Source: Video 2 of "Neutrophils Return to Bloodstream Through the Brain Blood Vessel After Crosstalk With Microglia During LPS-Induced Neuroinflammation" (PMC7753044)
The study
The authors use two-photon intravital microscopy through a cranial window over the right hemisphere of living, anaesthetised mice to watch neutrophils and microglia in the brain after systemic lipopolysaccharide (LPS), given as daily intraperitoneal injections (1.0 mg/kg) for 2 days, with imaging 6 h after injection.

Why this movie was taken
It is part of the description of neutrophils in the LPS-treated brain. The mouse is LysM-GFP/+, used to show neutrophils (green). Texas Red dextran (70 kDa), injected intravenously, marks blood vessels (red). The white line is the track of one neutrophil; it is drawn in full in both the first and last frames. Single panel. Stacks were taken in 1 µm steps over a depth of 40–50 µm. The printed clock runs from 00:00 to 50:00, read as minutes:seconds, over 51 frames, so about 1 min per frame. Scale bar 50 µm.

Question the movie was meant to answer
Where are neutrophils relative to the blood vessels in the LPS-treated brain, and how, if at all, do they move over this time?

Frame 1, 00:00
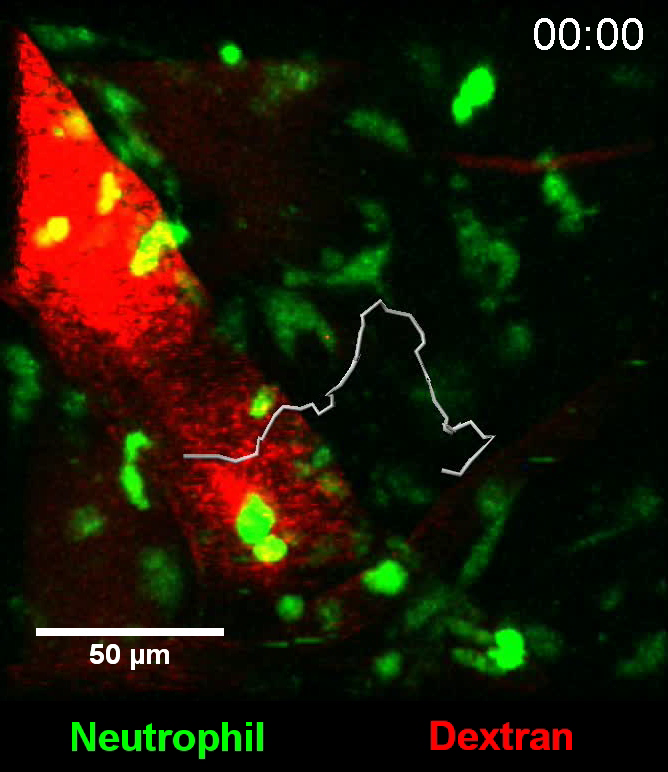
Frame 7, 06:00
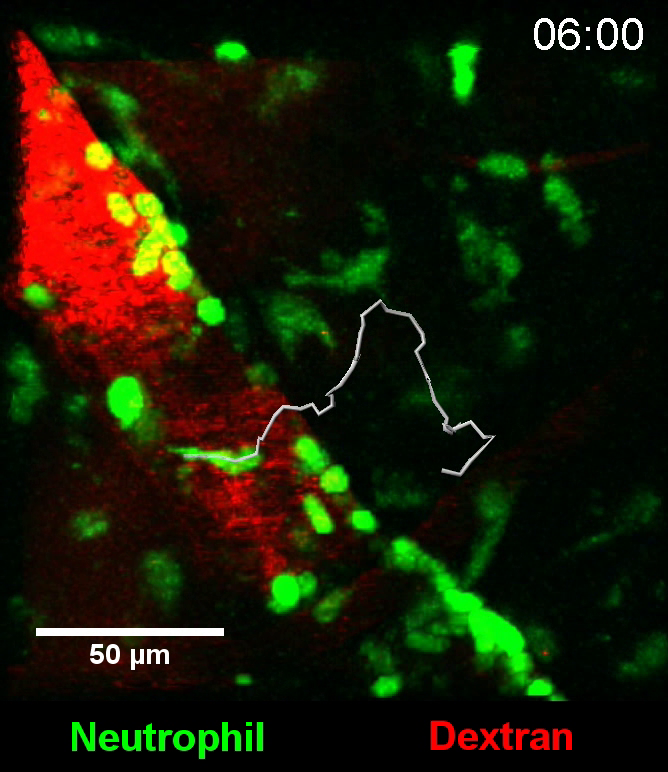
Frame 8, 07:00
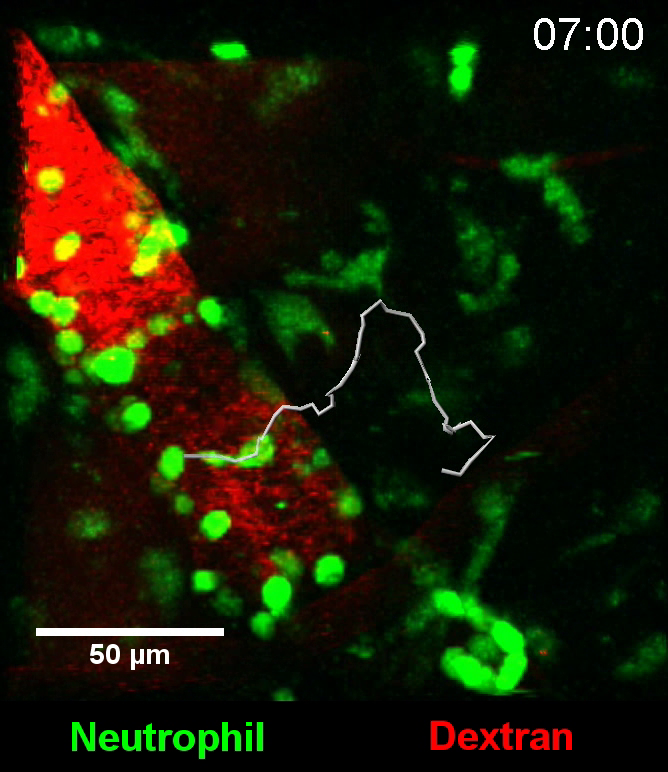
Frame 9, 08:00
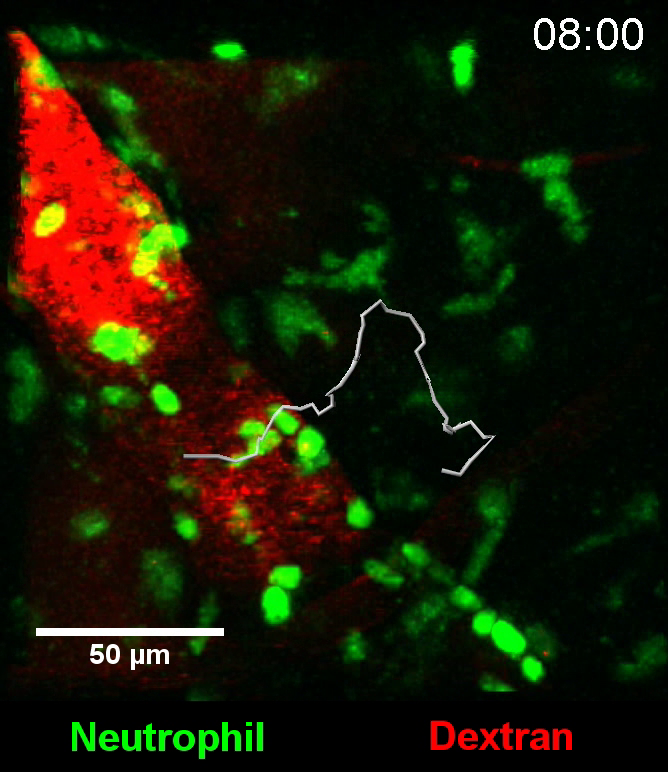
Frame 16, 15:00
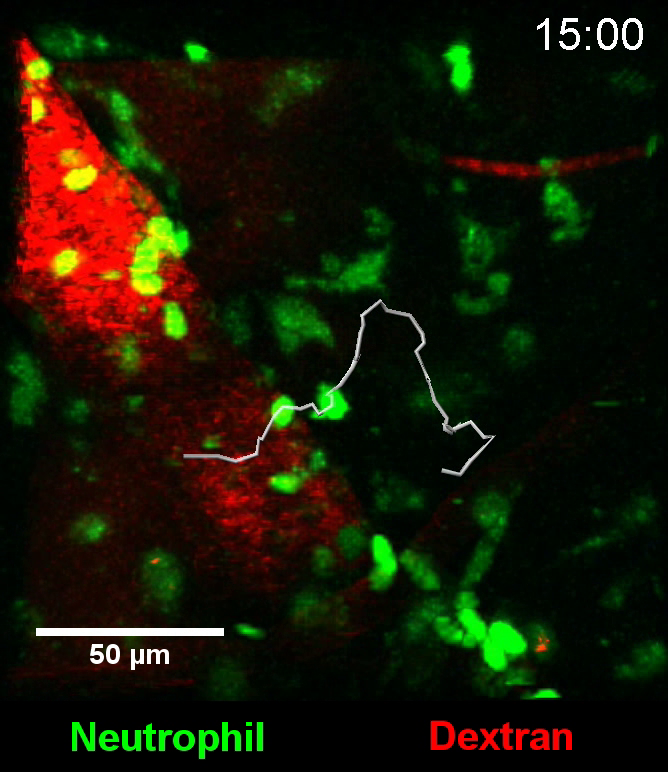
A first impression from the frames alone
The tracked neutrophil crosses the vessel almost at right angles and may never have been in the lumen. At 00:00 the elongated cell that probably becomes the tracked cell lies at, or a few micrometres outside, the vessel's far edge. It then traverses nearly the full width by about 12:00 while neighbours are exchanged within minutes, and leaves on the other side. A luminal crawler exposed to flow usually has some bias along the vessel axis. A straight transverse crossing fits equally well a cell already outside the vessel that crawls over or under it. That would turn the apparent transmigration into perivascular or meningeal migration.

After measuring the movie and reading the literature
Neutrophil crosses vessel sideways, probably inside it
One tracked immune cell crosses a brain vessel almost at right angles to its length before leaving it, but it dims the blood dye in 3 of the 7 minutes measured, as a cell inside the vessel could, so the suggestion that it was never in the blood is not supported, although it is not excluded.

The first reader made two claims about one cell: it crosses the vessel nearly at right angles, and it may never have been in the blood. The first holds; the second is not supported, though not excluded. The decisive tests, z position and an endothelial label, cannot be run on a projection, and no cell known to lie over the vessel was available as a negative control.

Because dextran fades here, I outlined the vessel by where green cells come and go within minutes. This band spans about 47 µm. The cell is followed cleanly from 06:00, at the midline. By 13:00 it has moved 27 µm sideways and 2 µm along the vessel, at about 4.4 µm/min, 87 degrees to the axis up to 12:00. The 00:00 cell straddles the left edge of the band and is plausibly the same cell, but an aggregate covers the start point from 03:00 to 05:00, and the published figure begins at 6 min. Midline-to-wall crossing is shown; full-width crossing is inferred.

The reader asked for a dextran shadow. In 3 of 7 frames red under the cell is below the 5th percentile of shifted positions: 0.71 of expected at 06:00, 0.60 at 11:00 and 0.52 at 12:00, the last two at the wall. In 4 of 7 frames, 07:00 to 10:00, it is not, although 07:00 is borderline over other settings. A bright aggregate moving along the vessel gives 5 of 7. Green does not simply paint over red: 13 of 14 bright cells over strong red keep more than 0.9 of it, with the caution that red is near saturation there. Only 13-37% of other transient cells cast a significant shadow, so a missing one says little. At 05:00 the aggregate appears joined to the cell's trailing end, then moves on, leaving a flat cell with a roughly 25 µm tail. I infer a shared compartment, though a projection could mislead.

The premise also fails: neutrophils in the lumen are known to crawl perpendicular to flow as well (PMC6250837), so a sideways path does not argue against the lumen.

Best explanation: luminal crawling across the wall, then exit (about 70%). Migration outside the vessel keeps about 18%. The paper calls the event transendothelial migration and draws the track, without comment on its direction; its figures for this mouse give no z view. None of 3 other movies offers a comparable event. What remains is a fair caution about the evidence and one probable case of a known behaviour.

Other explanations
(a) Never luminal: perivascular or leptomeningeal cell crawling over or under the vessel (the reader's reading), about 18%. For: transverse path, start at the left margin, no shadow in 4 of 7 frames, continued migration in tissue after exit. Against: shadows at 06:00 and 11:00-12:00, which would need an outside cell to dent the lumen, and apparent contact with a cell moving along the vessel.
(b) Beneath the endothelium for part of the crossing, for example 08:00-10:00, about 10%. For: neutrophils are known to crawl there (PMC6250837); fits the missing shadow. Against: nothing in the movie marks endothelium.
(c) Identity error before 06:00, or confusion with neighbours touching the cell at 08:00: about 25%, as a modifier of the full-width claim. The midline-to-wall crossing does not need the frames before 06:00.
(d) Artefact of drift, dye fading, rendering or the drawn line, about 2% for the path: drift <=0.6 px, line fixed, red normalised for fading, no overpainting.

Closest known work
Nearest: PMC6250837 (opened at passages), a review stating that neutrophils crawl with, against and perpendicular to flow in the lumen and that Vav1 supports shear-induced perpendicular crawling. Same: transverse luminal crawling before exit. Differs: general statement citing other work; not this LPS brain case. Its primary papers were not opened. Left as new: only one probable example in a brain venule.
PMC3603207 (opened at passages): intraluminal crawling then transmigration in vivo, direction scored relative to flow and a chemokine gel. Differs: cremaster-type chemokine stimulus, not brain.
PMC10503216 (opened at passages): in vitro crawling before exit, half against and half with flow. Differs: no transverse class in the passages read.
PMC6513908 (opened at passages): neutrophils in perivascular spaces and leptomeninges after stroke; shows the rival compartment is real. Differs: stroke; no crossing cell followed in the passages read.
PMC7753044: the source (opened).
PMC5854356: seen in search only; two-photon neutrophil infiltration after photothrombosis.

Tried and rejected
Dextran edge alone as vessel outline: rejected, since dextran fades across the left side and with time (lower-vessel red 92 to 24). First shadow test with core/ring ratios: too noisy (control quartiles 0.67-1.09), replaced by the shifted-mask null. Objects on the line in frames 2-6 were mostly the aggregate, so not counted as tracked-cell shadow. In the aggregate, frames 3 and 4 gave no significant dip (6th and 53rd percentile). Overpainting as the cause of the shadow: tested on bright cells and not found. Repeats in other movies: none possible from the frames sampled. Searches for a primary paper on perpendicular crawling did not return one.

